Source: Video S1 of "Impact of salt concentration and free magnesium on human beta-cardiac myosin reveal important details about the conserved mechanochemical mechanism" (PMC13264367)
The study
The authors compare purified human beta-cardiac myosin motor fragments (subfragment 1, S1), wild type (WT) or carrying the dilated cardiomyopathy mutation E525K, in ATPase, actin-binding, nucleotide-release and in vitro motility assays under different salt and free magnesium concentrations.

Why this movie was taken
It is a representative in vitro motility recording of WT S1, labelled "WT 1mM Mg". This is probably total MgCl2, matching the lowest free Mg condition (about 0.2 mM), but the caption does not say so. There are no cells: myosin is fixed to a nitrocellulose-coated coverslip by an antibody, and rabbit skeletal actin filaments labelled with Alexa Fluor 555-phalloidin (white on black) are added with 2 mM ATP and methylcellulose at 25 °C. Myosin is not visible. Single panel, fluorescence microscope. The printed clock runs from 00:00 to 00:30, apparently min:s, with about 31 distinct frames (roughly 1 s apart, inferred). Scale bar 10 µm.

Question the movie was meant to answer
How do actin filaments behave on a surface of WT myosin at this magnesium concentration, and how fast, if at all, do they move?

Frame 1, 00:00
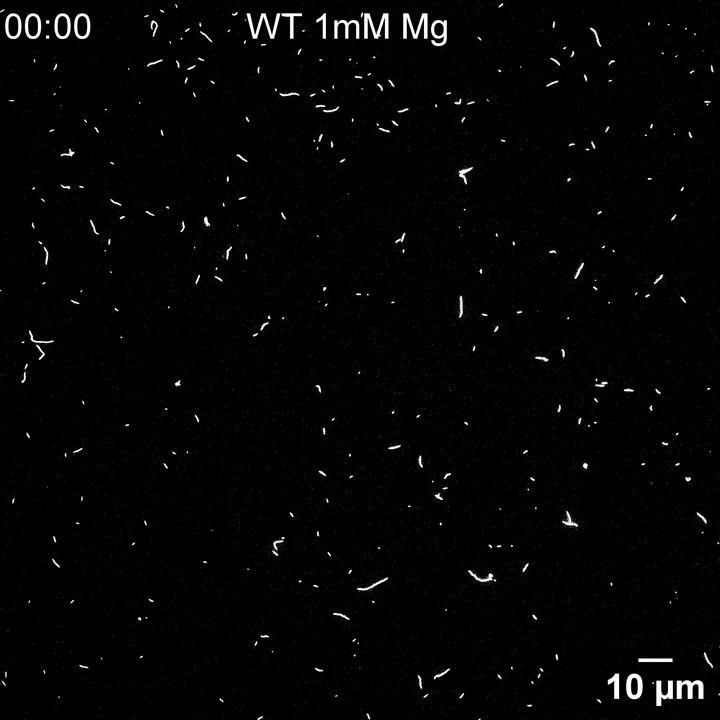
Human beta-cardiac myosin, the slow motor of the heart's ventricles, is fixed to the glass here by an antibody and is unlabelled, so its activity can only be read from the phalloidin-stabilised actin filaments lying over it. Each head normally binds ATP and lets go of actin, hydrolyses the ATP, rebinds, and swings its lever arm as phosphate leaves. It then holds on until ADP leaves and new ATP arrives. Many heads working out of step should slide a filament along its axis, pointed end first.

In other work, magnesium is needed with ATP for the cycle, but free magnesium also slows ADP release in many myosins. If the label means low free magnesium, heads should let go sooner and filaments should glide relatively fast; this movie alone cannot test that without a comparison.

At time zero, hundreds of separate filaments lie at the surface, mostly about 1–3 µm long, with a few reaching nearly 10 µm. They point in all directions, and some are bent or joined in small clumps, probably overlapping or tangled filaments. Their sharp focus places them near the myosin, but methylcellulose also confines filaments there, so neither attachment nor sliding can be judged yet.

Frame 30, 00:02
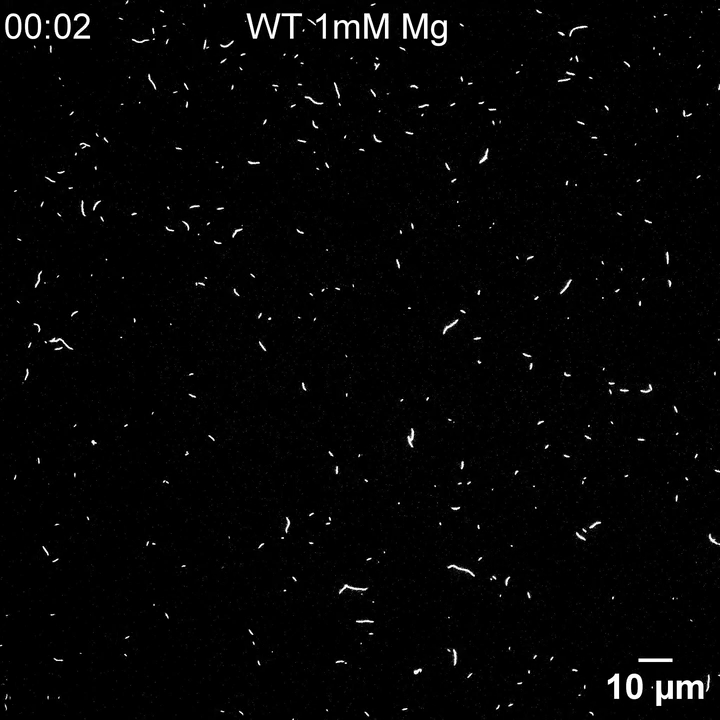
The myosin heads are working: within two seconds they have carried nearly all the filaments I can follow to new positions. Each of these filaments advances lengthwise, its tail following the bends made by its leading end, as expected when many heads pull on one polar track. Neighbours travel in opposite directions, such as two filaments passing near the lower edge, which rules out stage drift or bulk flow. Their steady headway also argues against diffusion under methylcellulose.

Several longer filaments advance about 6–7 µm, roughly 3 µm/s if the whole-second clock is accurate, and they move in both seconds without an obvious pause. Heads therefore probably release soon enough after their strokes not to stall the filament, though this speed cannot isolate the effect of magnesium.

Some of the clumps were only crossings: a T-shaped pair has separated, while two other filaments have met and now overlap.

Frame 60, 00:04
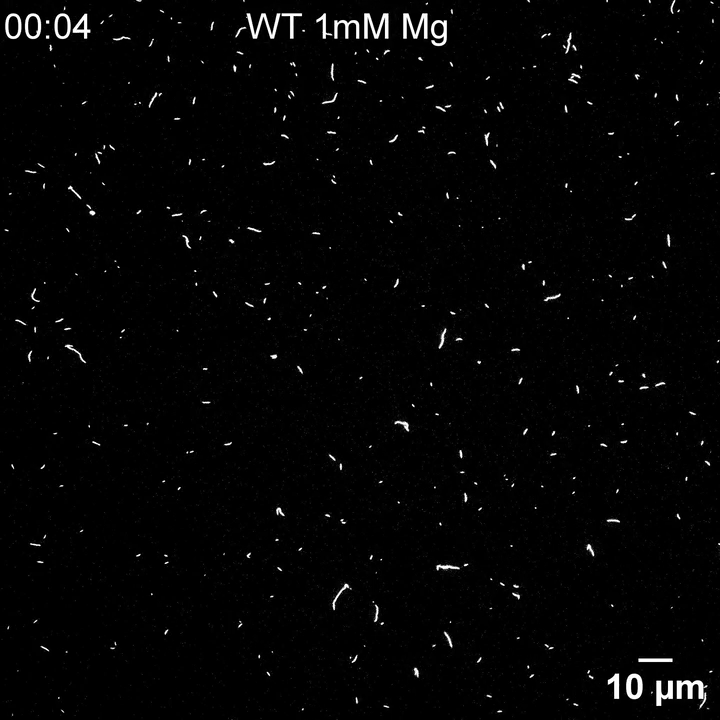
The myosin heads keep the filaments gliding with no general slowing, and the turns show how force reaches each filament. Below mid-field, a long filament slides round a sharp corner that stays put on the glass while its tail is drawn through at about 2.5–3 µm/s. Nearby, a straight filament turns roughly 90° within two seconds, its rear following its front. Probably the free leading tip swings by thermal bending until it meets the next heads, and their grip fixes the path for the rest.

Another long filament is being compressed. Its rear advances about 2.3 µm/s but its kinked front only about 1.7 µm/s, so it shrinks from about 9 to 7 µm end to end and thickens without losing brightness. Probably a slow or inactive head holds the front while active heads push the rear into it. Unhindered filaments mostly cover 2.4–2.8 µm in each second, so roughly 3 µm/s remains reasonable.

A few filaments do not travel. One compact clump near the lower edge stays in place and only changes shape. It is as bright as the single rod that lay there at the start, so it is probably one filament crumpled against inactive heads that cannot release actin with ATP. Since its neighbours glide, this looks local rather than a general effect of the magnesium condition.

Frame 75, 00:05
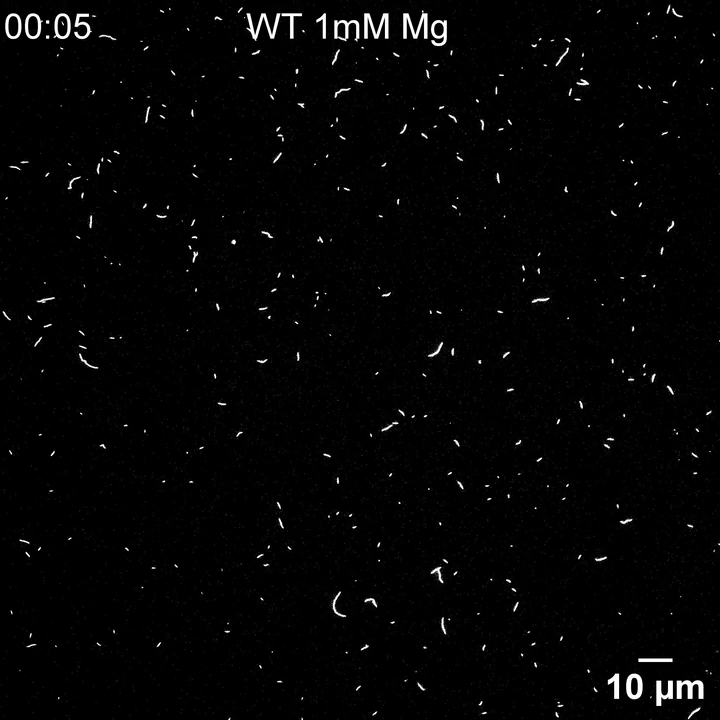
The myosin heads have probably torn a long filament apart. The filament that was being compressed near the lower edge is replaced by a T of two rods, about 3 and 4 µm long, with a shorter rod just above. No other filament lay close enough to supply the two limbs, and the three pieces together are about as bright as the original, so a break explains them better than a crossing. In other work, forces from surface myosin fragment gliding actin, and bending adds tension along the outside of the curve (PMC7948409).

The clump near the lower edge has also been pulled free. A rod of about 3.5 µm now leaves the site, and a faint speck stays where it was pinned, perhaps a scrap of actin still held by an inactive head.

Unbroken filaments from under 2 µm to about 8 µm all advance close to 4 µm, including the long one whose front turns into a smooth arc. Similar steps at every length suggest that speed depends on how quickly bound heads let go, not on how many heads a filament reaches. A step this large shared by the whole field, as between 00:01 and 00:02, more likely reflects a longer interval between images than a burst of motor activity.

A few dot-like objects barely move, one just right of centre, probably very short filaments or actin aggregates held by inactive heads.

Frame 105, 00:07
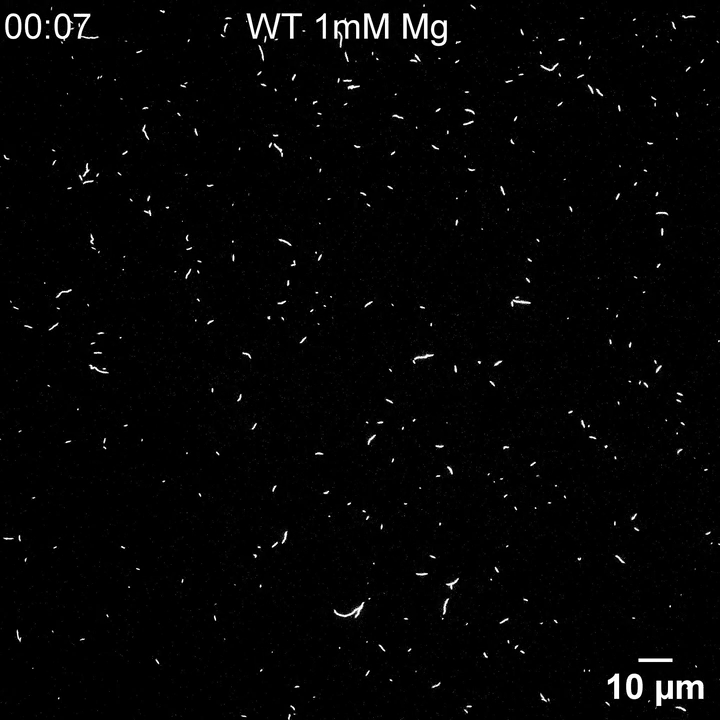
The myosin heads are still driving steady gliding. The long filament near the lower edge keeps steering through its arc, its tail entering the curve as its front swings round and then meets an oncoming neighbour. Bound heads along its length probably hold it in this bend, which a free, stiff actin filament would tend to straighten.

That filament and shorter rods advance about 2.5–3 µm in each second, again with little dependence on length at this head density. The return to smaller steps across the whole field supports uneven image timing behind the preceding 4 µm step.

The two limbs of the T near the lower edge come apart as separate rods of about 3 and 4 µm and slide roughly opposite ways, the second touching a short third filament as it goes. This does not argue against a break. Fragments keep their parent's polarity, but each has its own leading tip, and the rear one's had already been turned aside. The dot just right of centre has not moved through either second, consistent with local trapping by inactive heads, while filaments around it keep gliding.

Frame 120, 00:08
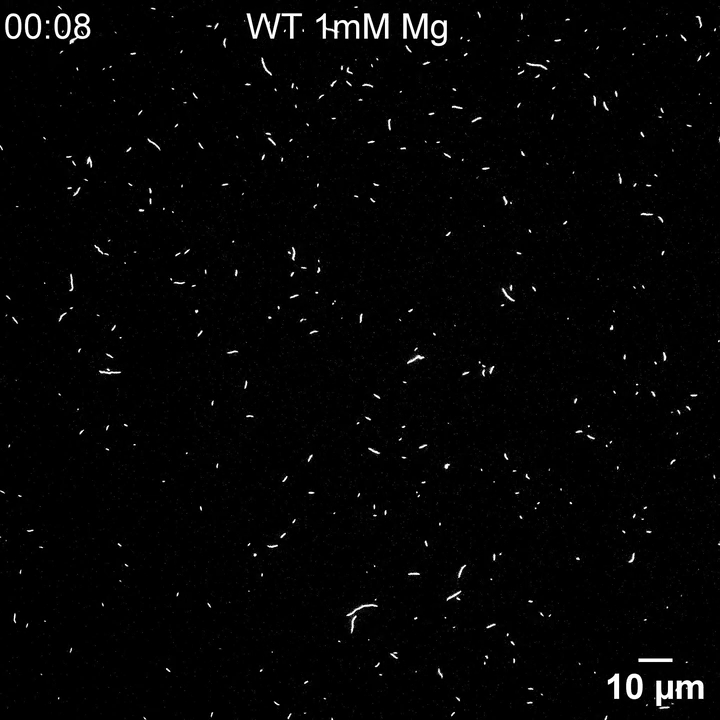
The myosin heads still carry most filaments along, and in one place the movement seems to have been blocked. Below and right of centre, a rod about 2.5 µm long becomes a compact bright spot where one of its ends lay. Probably its leading tip was held, perhaps by a head that cannot release, while active heads drove the rear forward until it buckled. Two short filaments overlapping could look the same.

Contact alone does not stop filaments. The long one near the lower edge advances about 4 µm and bends its front onto a new heading, while the neighbour it met slides away near its tail, so the two probably passed one another. A straight rod nearby moves only 2–2.5 µm along its axis, so speeds still vary locally.

The dot just right of centre remains fixed. Short filaments have come close to it, but this frame cannot show whether they will be caught.

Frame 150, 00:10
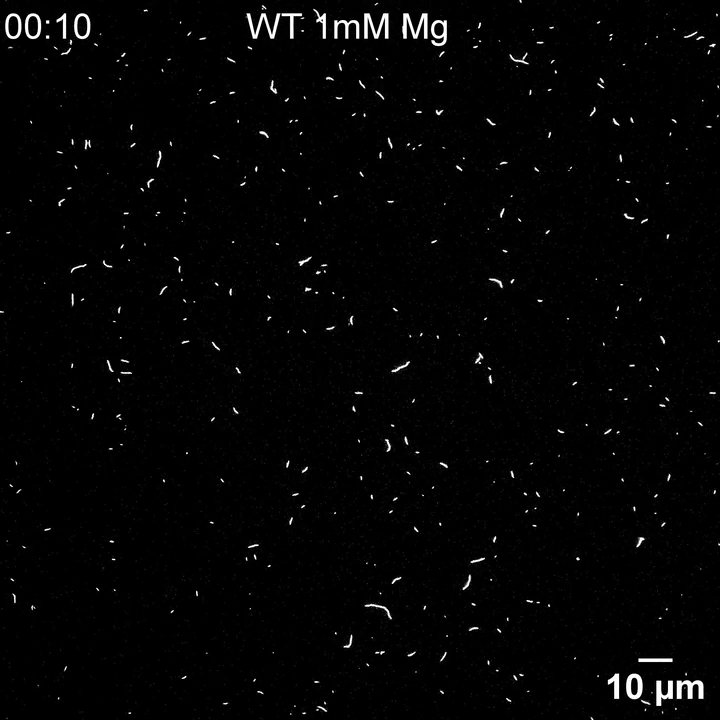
The myosin heads keep pulling steadily, and the blocked filament below and right of centre gives a clue to what stopped it. It stays a compact spot in the first second, then opens into a rod of about its former length at the same site. This favours one buckled filament over two overlapping ones, though a newly arrived filament could look similar. In other work, cycling heads at 2 mM ATP hold actin for only milliseconds, so an inactive head probably pins it; it has straightened but not yet visibly left.

Elsewhere little hinders gliding. The long filament near the lower edge advances about 3 µm in each second, both front and tail, while its front curves downward. The neighbour it met slides off the other way, confirming that they passed. Two shorter filaments nearby keep 2.5–3 µm/s, again matching the longer one.

Another dot, toward the lower right, stays fixed throughout. Short filaments now crowd the dot near centre, but capture is unresolved.

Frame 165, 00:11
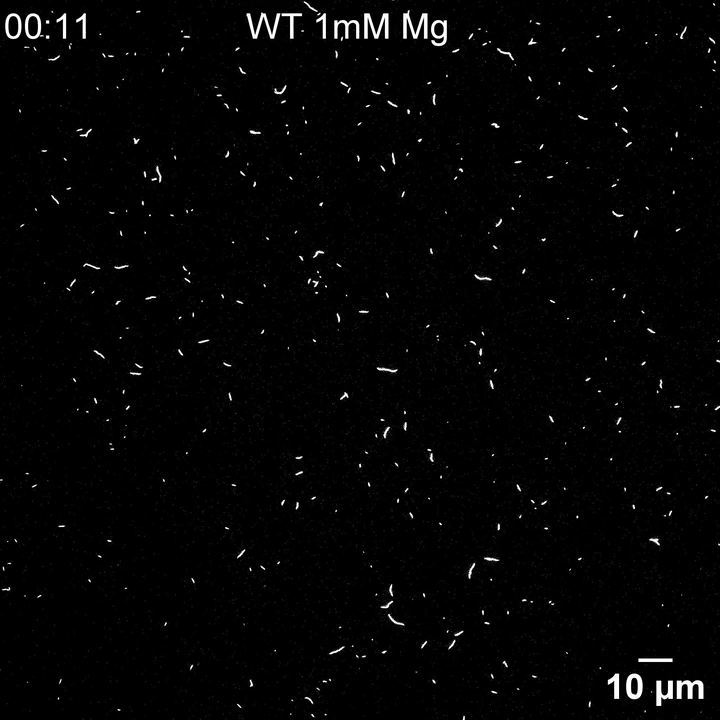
The myosin heads keep pulling hard, and in one place they have torn a filament in two. The long filament near the lower edge now has a leading piece of about 6 µm that continues on its downward heading. A second piece of about 4 µm lies behind it, its rear where the original tail should have arrived and its own new front turned aside near the bend. Together they match the former length of about 10 µm and its brightness, so a newly arrived filament is unlikely. In other work, forces from surface myosin fragment gliding actin, and bending adds tension along the outside of the curve (PMC7948409).

The filament blocked below and right of centre has escaped. It glides off about 4 µm away, nearly as bright as before, while a faint speck, absent before the block, stays at the site. Probably active heads pulled it clear of an inactive one, leaving a scrap of actin behind.

Unbroken filaments near the centre and lower edge advance about 4 µm, again a larger step shared across the field. Near the top left, one steers into a tight U.

The short filaments crowding the dot right of centre have mostly spread out, so most were not captured. The dot toward the lower right remains fixed.

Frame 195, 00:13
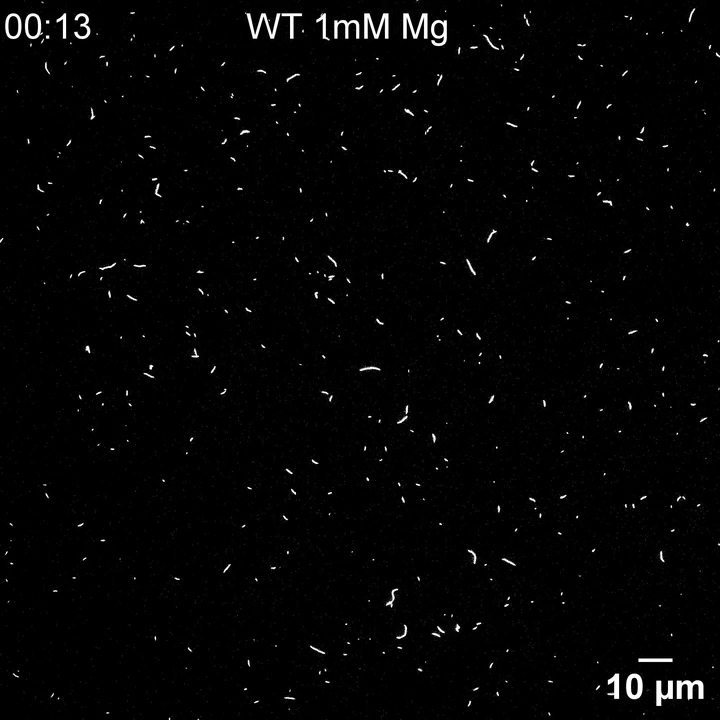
The myosin heads keep up steady gliding. A rod about 6 µm long near the centre, two filaments travelling in tandem at the left and a shorter rod in the lower right all advance about 2.5–3 µm in each second, which suggests that the preceding larger step came from image timing. A filament of about 3 µm near the upper left makes only 1–2 µm/s, probably because of local drag.

The tight U near the top left has been pulled out of its bend into an almost straight rod. Actin's own stiffness probably straightens it once the heads no longer guide it around the turn.

The two halves of the torn filament near the lower edge now follow separate paths. The leading piece curls into a hook, while the rear piece heads up and away, its tail still trailing as it did before the break. It overlaps a rod coming the other way, and the pair look first like a crescent and then like an S. Divergence does not contradict a common origin: polarity fixes which end leads, but the rear piece gained a new free tip that the heads it meets can steer independently.

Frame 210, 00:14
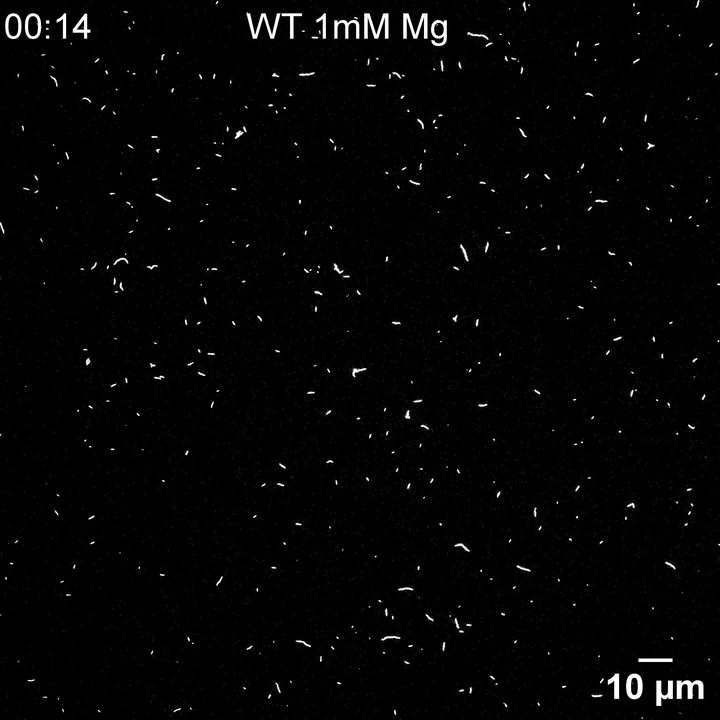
The myosin heads keep every clearly trackable longer filament moving, and they straighten two of the curved ones by drawing them out along their own tracks. The hooked filament near the lower edge, the leading half of the torn one, leaves its bend and becomes a shallow arc. The S behind it resolves into a rod of about 4.5 µm and a separate shorter rod, so the S was an overlap of two filaments. The longer rod matches the rear fragment in length and brightness and continues on that fragment's upward track, while the shorter one keeps going the other way. The two halves now travel in nearly opposite directions because each new tip has been steered by the heads it met.

These two, and several straight rods, all advance about 4.3–4.7 µm. Such a shared step suggests that the real interval exceeds one second; 1.5 s would give about 3 µm/s.

The 6 µm rod near the centre has crumpled at its front while its tail advanced about 4 µm. Probably a slow or inactive head holds the tip as other heads push the rear forward, although a sharp turn or a crossing filament could look similar.

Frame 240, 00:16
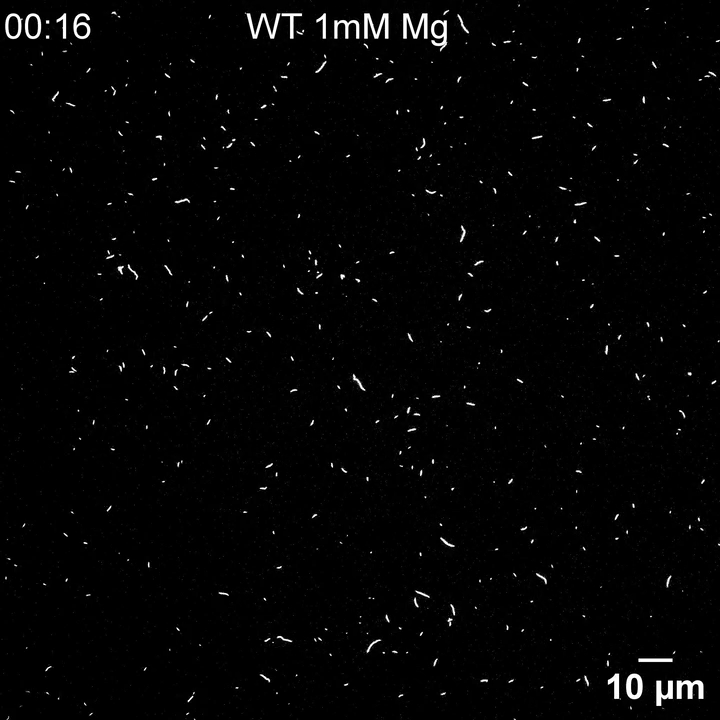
The myosin heads have carried the crumpled filament near the centre out of its apparent jam, so no head was holding it permanently. In the first second its front points into a new lower-right course while the remainder forms a hook. By 00:16 it is an almost straight rod of about 6 µm, its tail drawn through the bend. It was therefore probably making a very tight turn, although a brief hold and buckle could have started it. Unlike a lasting tether, either would let other heads pull the freed tip away. Its unchanged length argues against breakage.

The long filaments near the lower edge and upper left mostly advance 2.5–3.5 µm in each second, in different directions. This supports the idea that the preceding larger shared step came from a longer interval rather than a burst of motor activity.

A bright clump at the upper left separates into several short rods that move apart, so it was mainly a crossing of mobile filaments.

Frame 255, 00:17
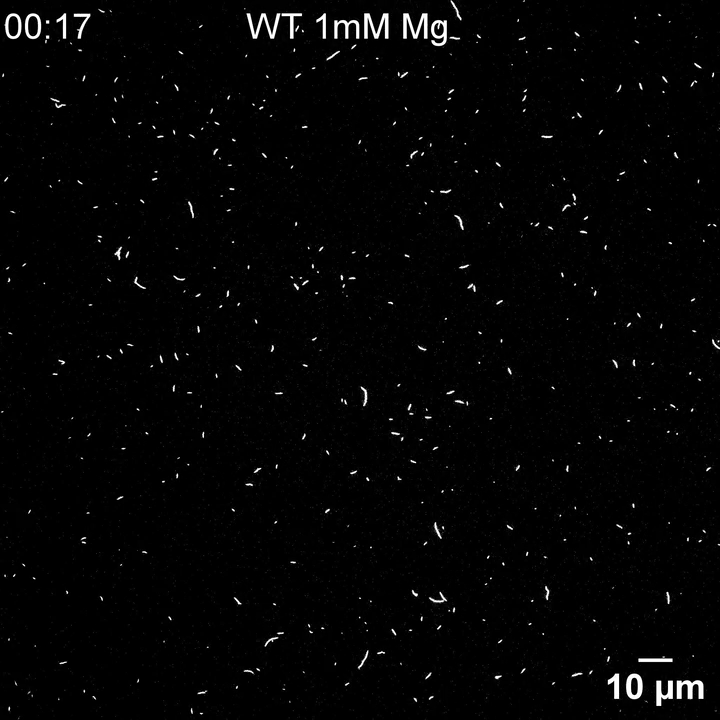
The myosin heads keep carrying the filaments along the paths their fronts open. In this step several filaments move about one body length, so each tail now lies almost where its front had been. The 6 µm filament near the centre bends its front downward as it goes, still unbroken, and one at the upper left turns nearly 90°. The heads probably grip each swinging tip at a new angle, and the rest of the filament is drawn after it.

These filaments and others near the lower edge, heading in different directions, all cover about 4.3–5 µm. As between 00:13 and 00:14, such a common jump suggests an interval longer than the rounded clock shows rather than a synchronised burst, so about 3 µm/s remains a reasonable but provisional estimate.

Near the lower edge, two oppositely moving filaments now touch in a V. Both advanced about 4.3 µm to reach it, so the contact has not visibly slowed either; whether they pass is unresolved.

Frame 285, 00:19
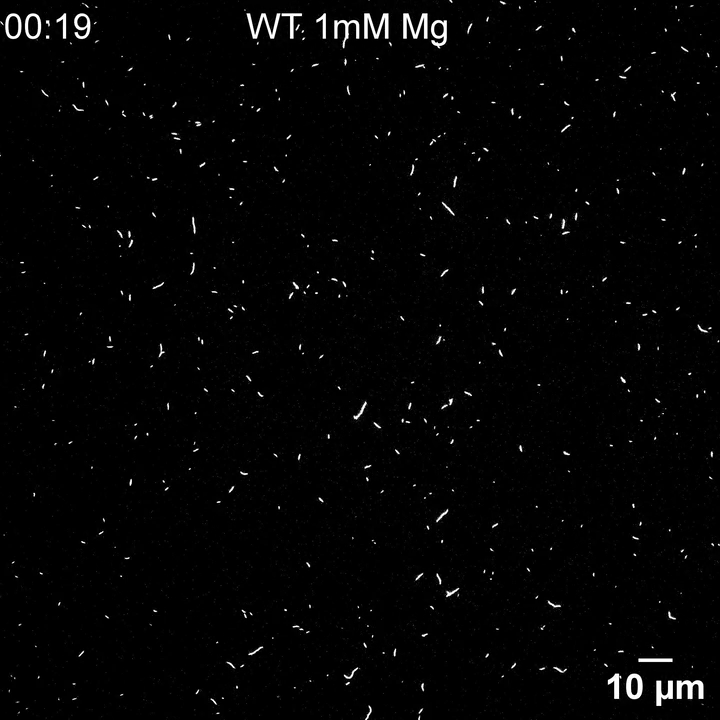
The myosin heads carry the two filaments of the V past each other, so that contact was no lasting barrier. The steeper rod keeps moving upward while the longer one slides to the right, each advancing about 2–3 µm in each second, and a clear gap separates them by 00:19. The longer filament now meets another short filament while still gliding.

At the upper left, the filament that had turned nearly 90° has probably broken at its corner. By 00:18 a leading rod of about 4 µm continues along the track while a rod of about 2 µm slides away downward from the bend. Their combined brightness matches the bent filament, as expected if heads pulling from both sides of the corner strained the actin there.

Above the former V, another filament changes heading by about 60° without breaking, and the 6 µm filament near the centre also follows its front around intact. These filaments and others heading elsewhere mostly cover 2.3–3 µm in both seconds, which again favours a longer interval behind the preceding 4.3–5 µm jump. Clumps at the upper left and left of centre tighten, then spread into separate rods, as crossings would. One small dot below and right of centre stays fixed.

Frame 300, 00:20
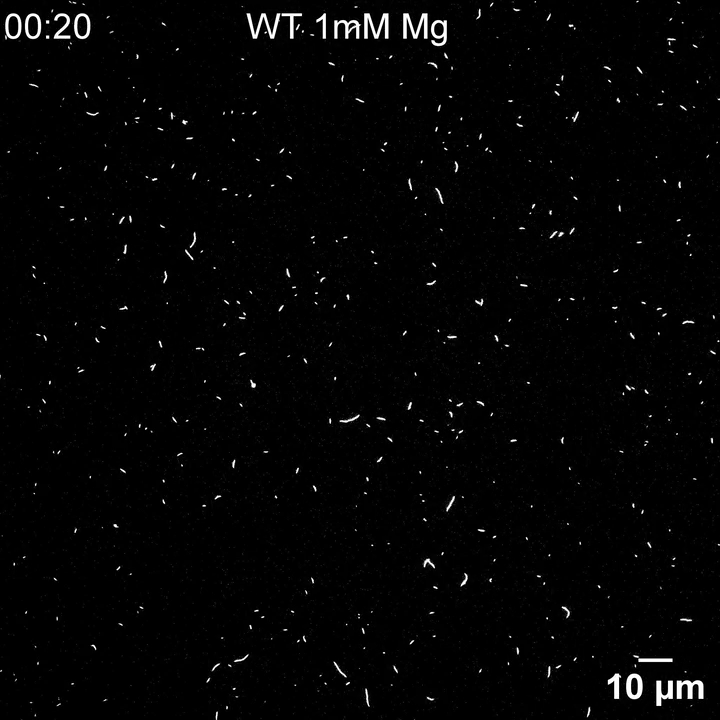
The myosin heads bend the roughly 6 µm filament near the centre onto a new leftward course. Its hooked front at 00:19 was the start of this turn, and the rest has followed it, unbroken, as a shallow arc. Front and tail both advance about 4.4 µm, and long rods nearby and at the lower edge cover 4.2–4.4 µm in other directions.

The larger jump again follows two smaller steps, which points to image timing rather than motor bursts. Averaging the whole cycle from 00:17 gives about 3.4 µm/s, a safer figure than any single step.

The long filament from the V glides clear of the short one it met and curves upward. The steeper rod now meets another filament tip to tip, with the outcome unresolved. Left of centre, two short rods are replaced by a bright compact spot with a stub, probably an overlap, though buckling against a stuck head is possible. The dot below and right of centre remains fixed.

